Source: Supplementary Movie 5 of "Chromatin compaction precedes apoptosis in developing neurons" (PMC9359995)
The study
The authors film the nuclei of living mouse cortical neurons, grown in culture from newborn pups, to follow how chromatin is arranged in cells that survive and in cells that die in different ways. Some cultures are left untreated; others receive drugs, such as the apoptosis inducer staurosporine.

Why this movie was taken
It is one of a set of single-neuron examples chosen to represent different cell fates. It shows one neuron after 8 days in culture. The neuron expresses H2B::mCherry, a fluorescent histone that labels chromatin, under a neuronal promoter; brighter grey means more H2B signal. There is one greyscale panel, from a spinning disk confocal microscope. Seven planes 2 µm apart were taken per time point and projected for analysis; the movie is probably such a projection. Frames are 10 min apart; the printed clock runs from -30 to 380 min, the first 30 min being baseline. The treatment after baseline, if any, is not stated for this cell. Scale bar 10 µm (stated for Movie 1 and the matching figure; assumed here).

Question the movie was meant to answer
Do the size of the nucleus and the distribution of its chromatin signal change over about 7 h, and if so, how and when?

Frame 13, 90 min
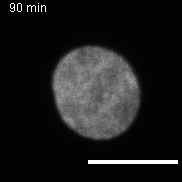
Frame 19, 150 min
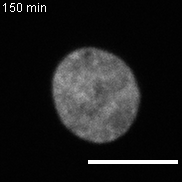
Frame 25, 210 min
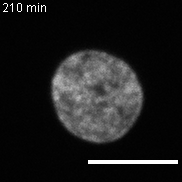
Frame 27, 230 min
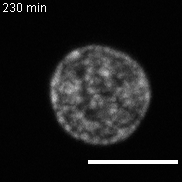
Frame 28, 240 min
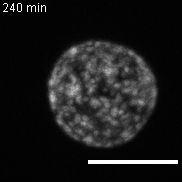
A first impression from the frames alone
Chromatin condenses for about an hour before the nucleus swells. Seen in the frames: fine H2B contrast climbs from 150 to 220 min, with a brief pause at 180 min, while projected size stays almost constant and landmarks barely rotate. The nucleus enlarges only at 230 min. Known from other work: ATP loss and raised divalent cations or polyamines compact chromatin in HeLa cells (PMC3694102). Inference: an ionic or energy change may reach the chromatin well before volume control fails, so texture could be an early warning of this type of injury. Strong neuronal activity is an alternative.

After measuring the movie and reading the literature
Chromatin turns grainy before abrupt nuclear swelling
In one dying neuron the chromatin becomes steadily grainier for about 70-80 minutes before the nucleus abruptly swells, an order the source paper already reports as an average over 19 neurons dying this way.

What cannot be tested comes first. The movie carries no calcium, magnesium or ATP signal and no z-stack, so the reader's mechanism is inference. Only one movie shows this fate, so everything seen here is 1 of 1.

In that neuron chromatin stays smooth for about three hours, then grows grainy. Fine H2B contrast leaves its 40-140 min band at 150-160 min and roughly doubles by 220 min, and a Sobel edge fraction similar to the authors' compaction measure rises about five-fold. The abrupt enlargement follows at 230 min. By 220 min about a third of the contrast rise but a ninth of the area rise is complete.

The granules are real structure. Covariance between neighbouring pixels rises about four-fold in centre and rim alike, which noise cannot do. Blurring away the rise in the 2-4 px band would halve the sharpness of the outline, which barely changed until 200 min and rose about a tenth at 210-220. Rotation had nearly stopped by 150 min.

One result goes against the strict sequence. Area creeps up 5% over the same period. A broken-stick fit starts that creep at 140 min, no later than the contrast rise, and the two correlate at 0.97. So the texture change precedes the abrupt swelling step, but not clearly the first volume change. The pause at 180 min is noise.

The control neuron shows no rise (0 of 1). All three apoptotic neurons turn grainier before final collapse, but texture clearly leads size in only one. In Movie 2 shrinkage comes first, and Movie 4 is mixed.

The source paper already has the result. It aligned 19 necrosis-like neurons to swelling and reports significantly raised edge count and compaction at least 50 min before the size peak, then a stronger second rise. Fig. 1e-g plots this, with mean size also creeping up beforehand, and Fig. 1b-c shows this very cell. The reviewers were told that the rise is present from two hours before. Only the movie caption leaves it out. Supplementary Fig. 5 covers an apoptotic nucleus only.

ATP loss or deprivation compacts chromatin in HeLa and HL-1 cells, so an energy or ionic cause is plausible and untested. As an early warning of this type of injury, texture is weak: granulation also occurs on the way to apoptosis, and 10.4% of control and 55.8% of staurosporine-treated neurons are classed as merely granulated. What remains new is one cell's trace.

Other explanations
1. Compaction and slow swelling start together, then both jump. For: broken-stick onset of area 140 min against 145-155 for contrast, r = 0.97; mean intensity drops; the paper's mean necrotic size also creeps up before t = 0. Against: contrast is 30-35% done when area is 11.5%; a few per cent of dilution is too small to double contrast (inference). About 50%. It does not remove the observation, but weakens 'before volume control fails'.
2. Focus shift. For: edge gradient rises at 210-220 min. Against: nearly flat at 150-200 while contrast rises; blur test. About 3% as full cause, though it may add a little late.
3. Noise, bleaching, display scaling. Against: lagged autocovariance and stable integrated signal. Under 2%.
4. Activity-linked remodelling, which the authors describe as similar but transient. Against: here it continues into death. About 7%.
5. Energy or ionic change. For: HeLa and HL-1 work. No reporter here. About 30% as cause.

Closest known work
PMC9359995 (source, opened), nearest: same order in the same cell type and fate, n = 19. Left as new: only this cell's own trace and its concurrent 5% area creep.
PMC3694102 (opened): ATP depletion, divalent cations and polyamines compact chromatin in HeLa cells, even with a calcium chelator; no death or swelling sequence in the passages read.
PMC4635527 (opened): 1 h oxygen and nutrient deprivation reversibly compacts HL-1 chromatin with ATP loss and polyamine relocation, without a significant change in nuclear volume; not followed to necrosis in the passages read.
PMC5133622 and PMC9313431: search abstracts only, not opened (calcium and mitotic chromosome condensation; protease activity before calcium deregulation in excitotoxic neurons).

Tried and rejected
Rejected as full explanations: focus, shot noise, saturation, bleaching, rotation, a regional effect. Rejected claims: the 180 min pause (noise); strictly constant size (area creep from about 140 min); a clean lead of texture over size in every apoptotic movie (1 of 3). My first edge-width measure failed for most frames and was replaced by an edge gradient. Axial swelling cannot be excluded from a projection.

